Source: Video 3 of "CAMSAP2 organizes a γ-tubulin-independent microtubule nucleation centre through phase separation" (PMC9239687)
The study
The authors purify CAMSAP2, a protein that binds microtubule minus-ends, and mix it with purified tubulin in cell-free assays to test what role, if any, it has in microtubule formation.

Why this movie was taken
It is a time-lapse of a reconstitution on glass, with no cells. Preformed condensates of GFP-tagged full-length mouse CAMSAP2 were fixed to a coverslip through an anti-GFP antibody. A solution of 10 µM pig brain tubulin, 0.5 µM TMR-labelled tubulin and 50 nM free GFP-CAMSAP2 was then added. No preformed microtubule seeds are mentioned for this assay. Imaging was by TIRF microscopy at 37°C. Two panels appear to show the same field: left, magenta, TMR-tubulin; right, green, GFP-CAMSAP2 (colours inferred from the labels used and another figure; the panels are unlabelled). Each field is 81.9 µm × 81.9 µm. One image every 5 s for about 20 min; no clock is printed, and the delay between adding the solution and the first frame is not given.

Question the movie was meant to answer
Do the tubulin and CAMSAP2 signals at and around the fixed condensates change over time, and if so how, when and where?

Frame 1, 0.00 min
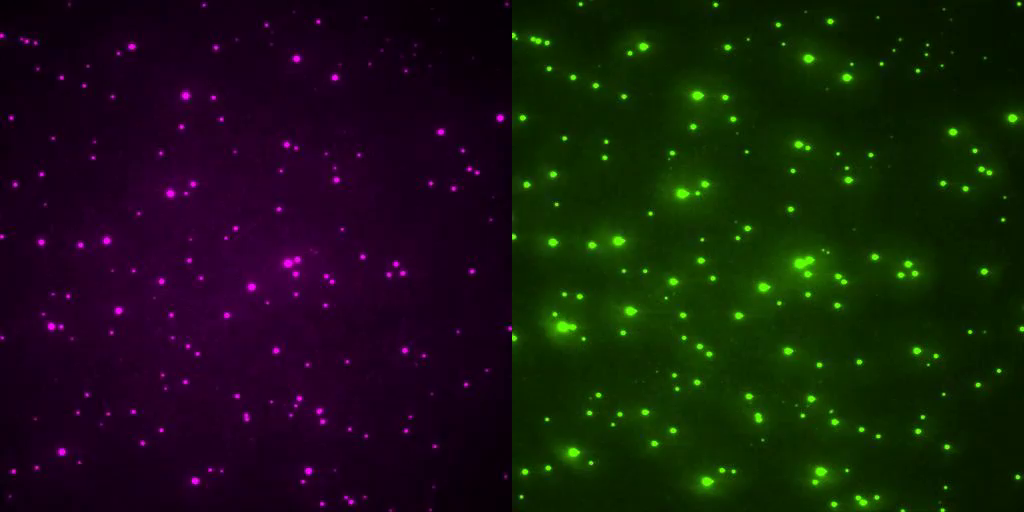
This is a cell-free system of two proteins. αβ-tubulin dimers assemble into microtubules, and CAMSAP2 is known from other work to bind and stabilise their minus-ends. Starting a microtubule is much harder than extending one, because a few dimers must first form a small, unstable nucleus. In other assays, pure tubulin near 10 µM can elongate existing ends but rarely nucleates by itself. With no seeds mentioned, the experiment asks whether CAMSAP2 condensates, by concentrating tubulin, can help it over that barrier, and whether CAMSAP2 then stays at the condensates or moves onto any polymer.

At this point the condensates have probably already recruited tubulin: nearly every GFP-CAMSAP2 spot has a matching TMR-tubulin spot, well above the dim solution around it. Larger condensates generally carry more tubulin, but the match is not strict. One of the brightest CAMSAP2 clusters, near the left edge, has only a modest tubulin signal, which argues against GFP bleed-through as the whole explanation. Loading must have been quick or happened during the unrecorded delay before imaging.

No microtubules are resolved: the tubulin spots are compact, with no filaments extending from them. Enrichment has therefore come before visible polymer, although nuclei or oligomers too small to resolve could already be present.

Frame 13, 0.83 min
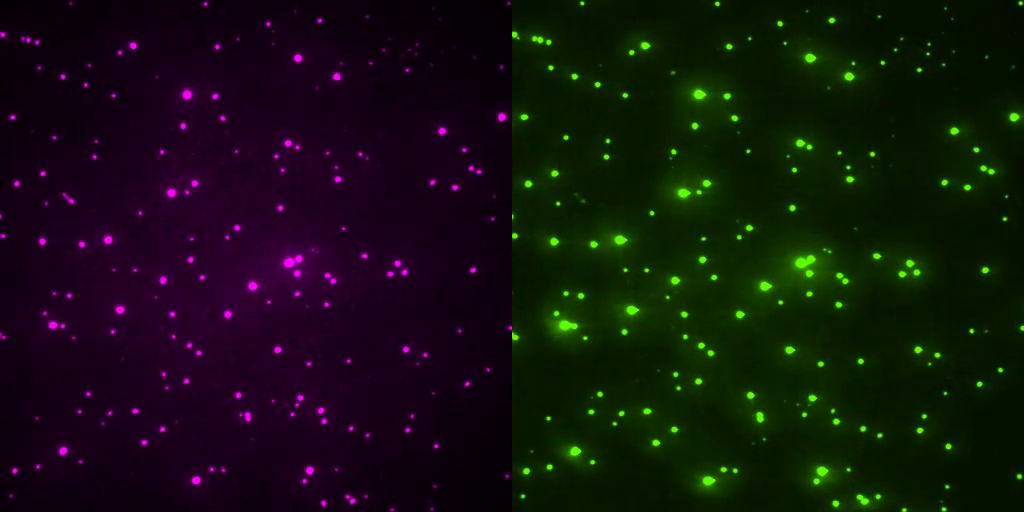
The condensates are still in a lag before visible polymer, but they are not idle: they keep drawing tubulin in. The tubulin held by a typical isolated condensate rises by about a third in these 50 s and its spot widens slightly, while no filament grows from any of them. Concentrating tubulin has therefore not yet produced a resolvable microtubule, though small nuclei could be forming inside.

CAMSAP2 on the condensates also rises, by roughly a tenth. Over the same time the diffuse GFP-CAMSAP2 signal between them drops by about a third, fastest in the first half minute. Recruitment of free CAMSAP2 to condensates or glass fits both changes. Bleaching alone would not brighten the condensates, although settling focus may contribute.

One new object appears near the end, in the left part of the field: a short, elongated tubulin signal about 1.5 µm long with faint CAMSAP2, lying apart from the large condensates. At typical plus-end speeds of 1-2 µm/min, it could not have grown there in the few seconds since it was absent. It more likely landed from solution, as a short microtubule or a tubulin-CAMSAP2 assembly, so it is not evidence of nucleation at a condensate.

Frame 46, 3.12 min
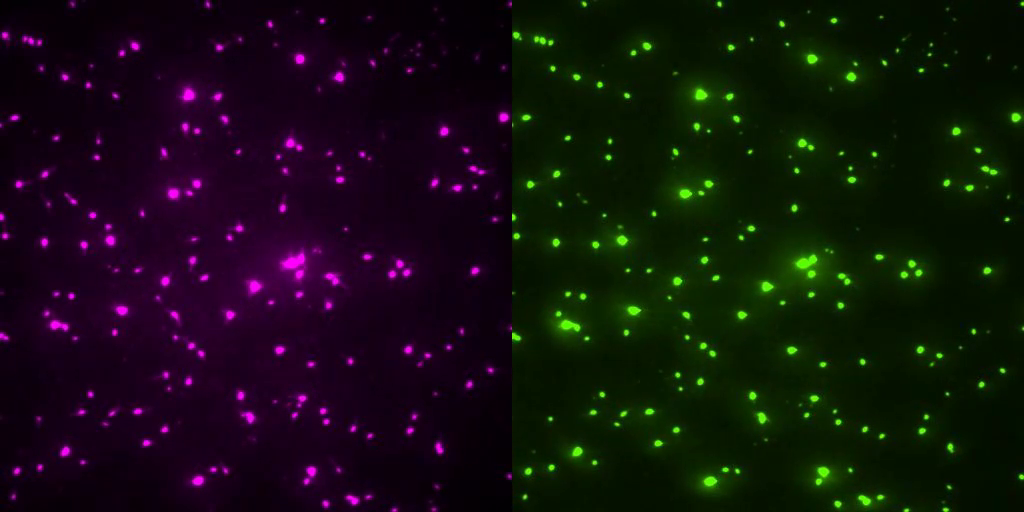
The lag is ending: some condensates now probably carry their first short microtubules. Tubulin keeps accumulating, to about twice its starting amount on a typical condensate. From roughly 1.7 min it begins to bulge or taper outward from a few of them, most clearly from 2.3 to 3.1 min. One just above the central cluster sends out a faint tail of roughly 1-2 µm, and the cluster itself becomes ragged. The tails point in different directions on neighbouring condensates, which argues against drift or blur. Their slow extension fits microtubule growth, probably from nuclei formed in or on the tubulin-rich condensates, although capture of tiny microtubules from solution is not excluded.

CAMSAP2 begins to change shape with the tubulin. About one in six isolated CAMSAP2 spots is now elongated, against about one in twenty before 2 min, and it points the same way as its tubulin. CAMSAP2 has probably started to coat the first stretch of polymer, while most spots are still round. Its diffuse signal has nearly levelled off.

A few new compact tubulin spots also appear abruptly between condensates, probably landing from solution. The earlier elongated object stays attached and changes little, so the new growth is mainly at condensates.

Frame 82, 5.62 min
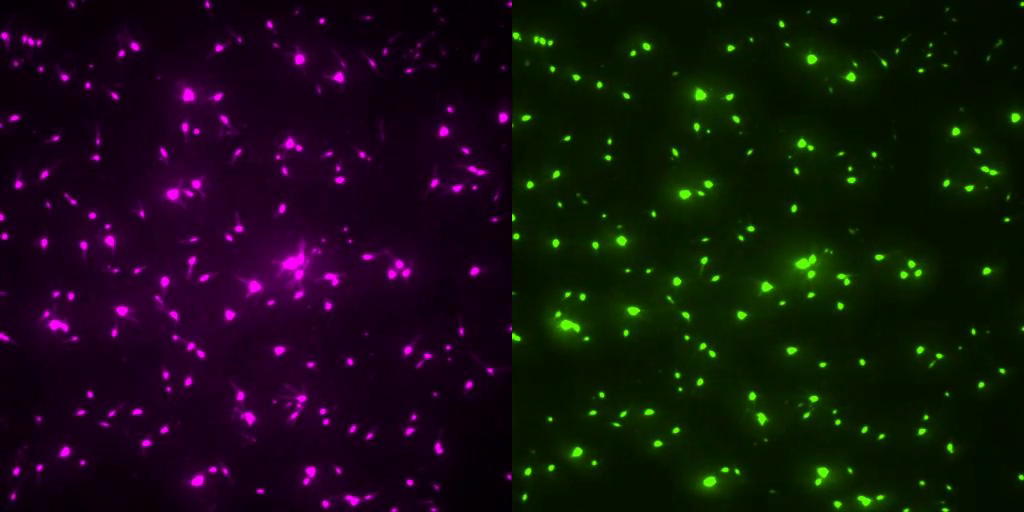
Nucleation at the condensates is now widespread, and the young microtubules are elongating. Many condensates carry one or more thin tubulin filaments. The large central cluster and a smaller group below it become spiky, with filaments pointing outward in several directions like small asters. Several filaments sharing one base are easier to explain by repeated nucleation in a tubulin-rich condensate than by chance capture, though capture remains possible. Condensates started at different times, and some still show no filament, as expected if nucleation is probabilistic.

One filament left of the central cluster creeps outward at about 0.6 µm/min until it meets a neighbouring group near 4.8 min. At about 5.5 min it loses its outer 2 µm or more within two frames, many times faster than it grew. That suggests catastrophe, although a free end could have swung out of the TIRF layer. A short stub remains.

CAMSAP2 is spreading along the inner ends of the polymer. About a third of isolated CAMSAP2 spots are now wedge- or spindle-shaped, aligned with the tubulin beside them, and in the upper right several small spots have become short rods. The thinner outer rays carry little or none. This fits binding to a minus-end-proximal stretch, but polarity is not shown directly.

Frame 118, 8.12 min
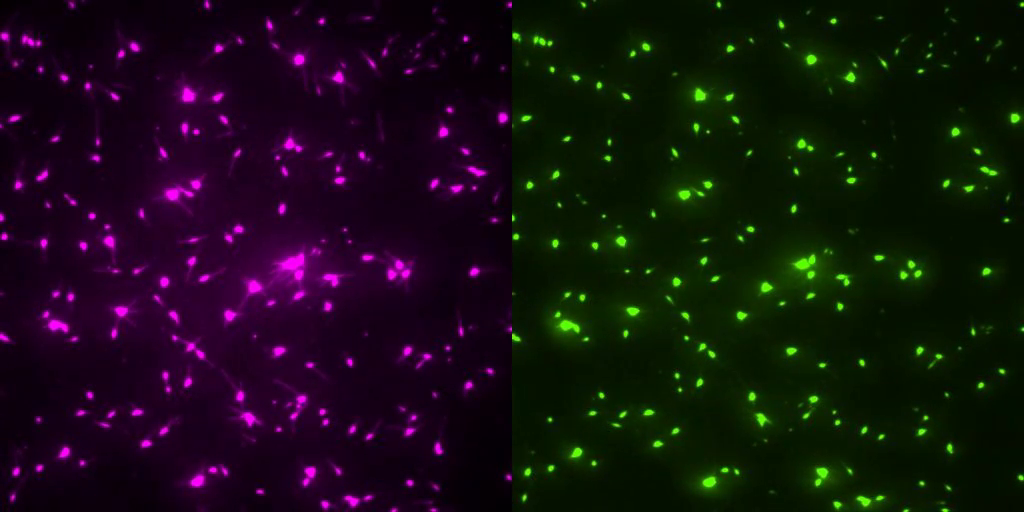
Elongation now dominates: microtubules lengthen from condensates that had already started, and several have become clearer asters. The central cluster, the pair to its upper left and the trio to its right all carry more or longer tubulin rays, so each tubulin-rich condensate probably nucleates repeatedly.

The longest new line is probably two microtubules that meet. A ray already present on a condensate below and left of the centre lengthens steadily, at well under 1 µm/min, toward a neighbouring pair. From about 7 min a second, shorter ray leaves the pair in the opposite direction. The gap between their tips closes by about 8 min, leaving a continuous line about 9 µm long between the two bases.

Growth is not uniform. The central cluster's upward rays fade by 8.1 min while others lengthen, fitting shrinkage or a free end leaving the TIRF layer.

CAMSAP2 continues to spread over the inner ends: about half of the isolated spots are now elongated along their tubulin. A faint CAMSAP2 signal also follows the connecting line. Compact tubulin particles that landed without CAMSAP2 give almost no signal in the GFP channel, so this is probably weak lattice binding rather than TMR bleed-through.

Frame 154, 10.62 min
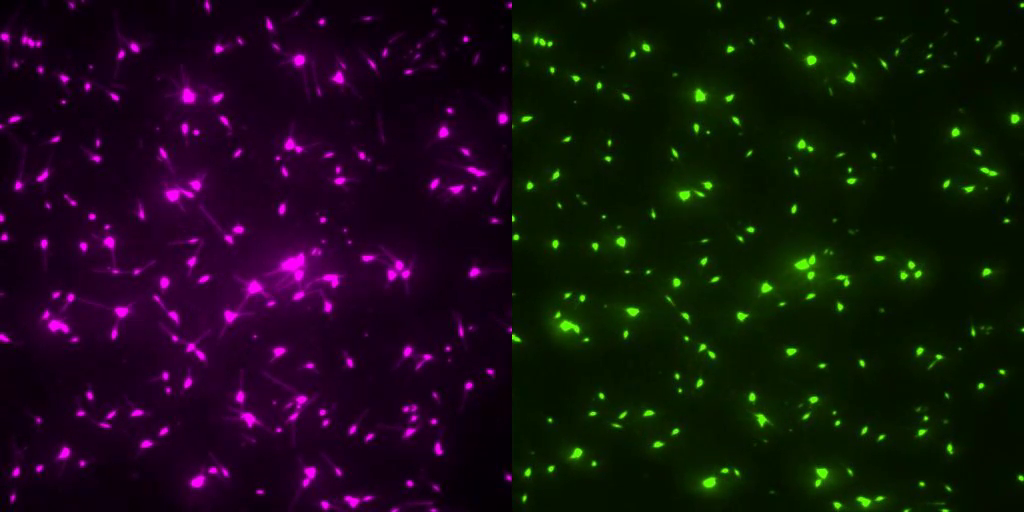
Growth and shrinkage now run side by side, while the CAMSAP2-rich bases stay fixed. The connecting line breaks up as two separate microtubules would. The longer one, from the lower condensate, retreats to its base between about 8.7 and 9.0 min, roughly 15 µm/min, as in catastrophe and rapid depolymerisation. The shorter one, from the pair, survives until about 10.5 min. The weak CAMSAP2 along the longer one goes with it, so sparse lattice binding gave little protection. The condensate it left soon carries an upward ray instead, so the site remains active.

Other microtubules lengthen. One at the lower centre extends from about 5 to 7 µm, at 0.6-0.8 µm/min. Left of the central cluster, the filament lost near 5.5 min regrows from its stub along the same line and is lost again at 9.6 min. Two long lines, on the condensate left of centre and below the upper-left pair, become visible within a frame or two between 9.1 and 9.4 min. That is too abrupt for growth alone, so they probably swung or settled onto the glass.

CAMSAP2 now marks more than half of the isolated bases as wedges or spindles. Retreating filaments stop near these coated ends, consistent with a stabilised inner segment.

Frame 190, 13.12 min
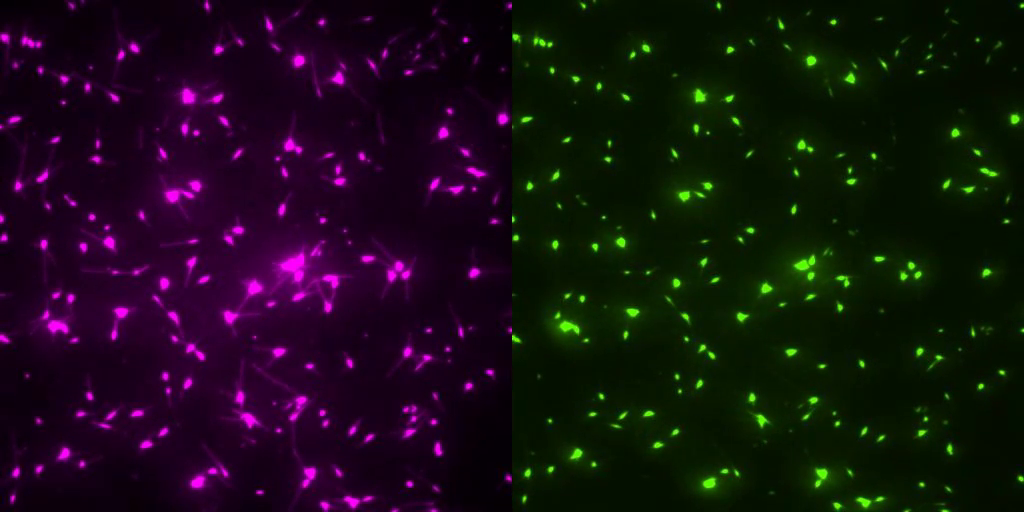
The microtubules are still turning over individually, with growth and loss at neighbouring sites and no common collapse. The ray on the condensate left of centre is lost between 11.4 and 11.7 min. The line below the upper-left pair retreats inward over about 6 µm between 11.6 and 11.9 min, more than 20 µm/min. Both fit catastrophe, and the inward retreat makes escape from the TIRF layer less likely for the second.

Meanwhile the lower-centre microtubule lengthens from about 7 to 9 µm, just under 1 µm/min, and two roughly horizontal filaments left of the central cluster extend more slowly, at about 0.6 µm/min. The condensate above these loses its downward ray by about 12.3 min, while a new ray extends up and to the left to several micrometres. One site can therefore support microtubules with separate fates, which strengthens the case for repeated nucleation, though capture is not excluded. Elsewhere a lost ray simply regrows: the filament left of the central cluster that vanished at 9.6 min lengthens again along its old line.

CAMSAP2 keeps the wedge and spindle shapes it has already reached and adds little along the outer rays. If it holds the inner, minus-end-proximal segments, it still leaves the outer ends free to grow and shrink.

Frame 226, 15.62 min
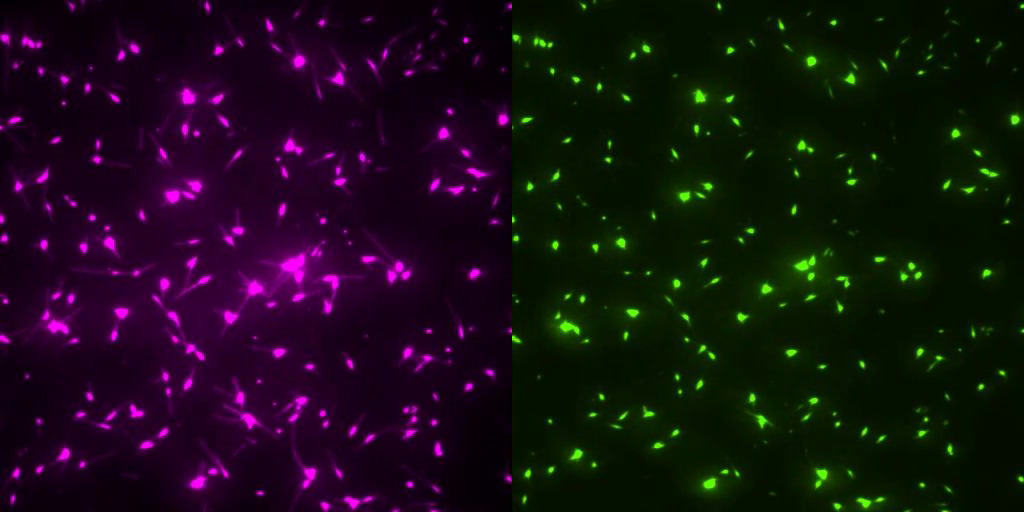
The bases keep working as long-lived sites while individual microtubules come and go, so the system remains in turnover without net collapse. The strongest new evidence for repeated nucleation is the condensate just left of the central cluster: it gains several short rays from about 14.4 min. The condensate farther left loses its up-left ray by about 14.9 min, then shows a short downward one by 15.6 min.

The clearest catastrophe is that of the long-lived lower-centre microtubule. After growing for some 10 min to about 9-10 µm, it retreats steadily toward its base from 15.1 min and is nearly gone by 15.6 min, roughly 15 µm/min. The upper of the two horizontal filaments is also retreating by then, at about 12 µm/min. Such inward retreats show depolymerisation from the outer end rather than escape from the TIRF layer. The trio right of centre loses its lower rays while one pointing up and left lengthens to about 7 µm.

Not all new polymer is made at the bases. A bright line about 5 µm long, with CAMSAP2 on its inner part, appears within 25 s beside an elongated condensate, too fast for growth, so it probably landed or swung down. Lower left, a compact assembly carrying both proteins joins another condensate.

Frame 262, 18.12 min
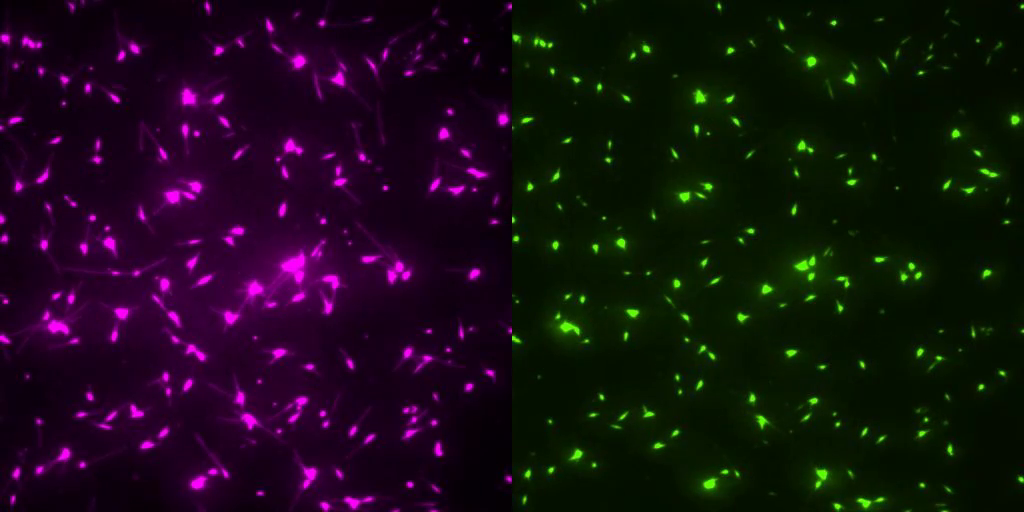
The system is still in turnover: outer ends grow steadily at roughly 0.6-0.9 µm/min, then vanish some 15-20 times faster, as dynamic instability of plus-ends predicts. A clear example is the ray on an elongated condensate left of the central cluster. It lengthens until about 17.9 min, when it spans some 8 µm, then retreats to its base by 18.1 min. A ray from the condensate below the central cluster also grows to about 5 µm and is lost late. A long curved line joining two lower-centre condensates loses its upper part between 17.3 and 17.7 min while the part rooted on the lower condensate stays, so it was probably two microtubules.

Loss is followed by regrowth. The upper horizontal filament, which shrank to a stub of about 2 µm by 15.9 min, lengthens again along the same line at about 0.8 µm/min. Outgrowth from a surviving stub would avoid a new nucleation event, although re-nucleation at the same site is possible.

These late losses probably reflect separate catastrophes, because the remaining horizontal filament creeps to more than 8 µm and the trio's up-left ray persists. CAMSAP2 on the inner part of the bright ray fades as that ray is lost, but the wedge-shaped bases remain.

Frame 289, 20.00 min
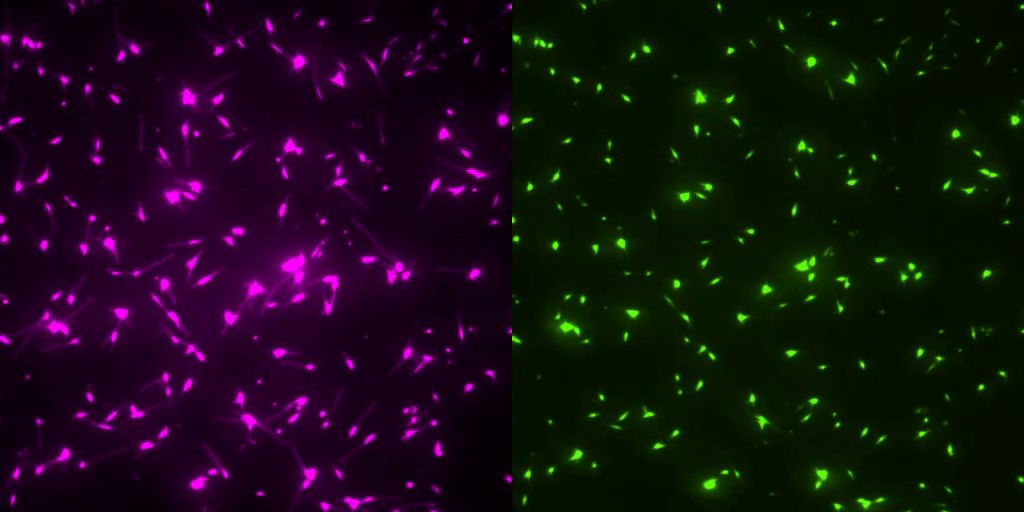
The plus-ends are still switching between growth and shrinkage, and here another depolymerisation is caught partway. The long horizontal microtubule left of the central cluster keeps roughly 9 µm until 18.75 min, is about 5 µm at 19.0 min, and is down to a stub by 19.4 min. That is roughly 10-15 µm/min, typical of plus-end shrinkage, and its inward retreat argues for catastrophe over escape from the TIRF layer. The small CAMSAP2 spots at its base stay, as does the ray pointing up and right from them, consistent with minus-ends held there.

Elsewhere growth continues. A downward ray below an upper-left condensate lengthens by about 2 µm, and the upper horizontal filament goes on regrowing from its stub. Two lower-centre condensates become joined by a bent line as two opposing rays, still separate at 18.1 min, meet.

CAMSAP2 stays as wedges and spindles at the bases, slightly dimmer than before, and does not extend along the long rays. Over 20 min its tubulin-rich condensates probably nucleate microtubules, coat and anchor their inner ends, and leave the outer ends dynamic. Without a CAMSAP2-free comparison, this movie cannot show that CAMSAP2 is required.

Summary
Fixed CAMSAP2 condensates appear to work as local microtubule-organising sites: they concentrate tubulin, probably lower the nucleation barrier, and keep hold of the microtubule bases. In another TIRF assay spontaneous nucleation needed about 15 µM tubulin but elongation only about 2 µM [PMC7280788], so 10 µM should extend polymer far more readily than start it. At 0 min nearly every condensate already carries tubulin, and the amount about doubles by 3 min. Short tubulin tails emerge at about 2-3 min. By 5.6 min many condensates carry filaments, and large ones form small asters, probably by repeated nucleation.

Growth and loss coexist from about 5.5 min. Filaments extend at roughly 0.6-0.9 µm/min and retreat inward at 10-20 µm/min, as expected for catastrophe at plus-ends. Bases outlast their rays, and several lost rays regrow along the same line, some more than once.

CAMSAP2 changes shape with the polymer. Elongated spots rise from about 5% before 2 min to 17% at 3.1 min, a third at 5.6 min and about two-thirds from 15 min, aligned with the adjoining tubulin. CAMSAP2 probably coats a short inner stretch and leaves most of each long ray nearly bare. In other assays CAMSAP2 remains bound behind a growing minus-end and stabilises that stretch [PMC9998277].

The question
Yes, both signals change, though differently. Tubulin is enriched at condensates from 0.00 min, tapers outward by 3.12 min, and forms rays and asters between 5.62 and 20.00 min. CAMSAP2 stays at the same sites, gains slightly in the first minutes, and elongates progressively from about 2.5 min. Its diffuse signal drops mostly in the first minute, perhaps through recruitment, focus or bleaching.

The movie answers where and when clearly. It only partly answers how: nucleation at condensates is the best reading, but capture of tiny microtubules is not excluded, and polarity is unmarked. The first tubulin loading was missed. Without a CAMSAP2-free or uncondensed control, the movie cannot show that CAMSAP2 or condensation is required.

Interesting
1. Retreating rays stop at short stubs close to the edge of the CAMSAP2-coated base, and several then regrow. CAMSAP2 may stabilise a minus-end-proximal segment that serves as a seed, sparing a new nucleation event. Moderately sure; blur and bundled rays limit the match. TMR bleed-through is small, because tubulin particles lacking CAMSAP2 barely show in the GFP channel. Test with polarity-marked microtubules and tubulin washout.

2. Most of the short assemblies carrying both proteins, including those near the upper right, develop in place from small CAMSAP2 spots already present at 0 min; only a few land later. Even small CAMSAP2 clusters may therefore nucleate or capture polymer. Fairly sure of the origin, unsure of the mechanism. Test by varying cluster size and omitting free CAMSAP2.

3. Tubulin alone in a spot may not be enough. A handful of compact tubulin particles with almost no CAMSAP2 stay compact, while most spots carrying both proteins elongate. Tentative, because the particles are few and could be inactive aggregates. Condensates also differ in onset and number of rays. Test by measuring both signals against lag time per condensate across tubulin concentrations.

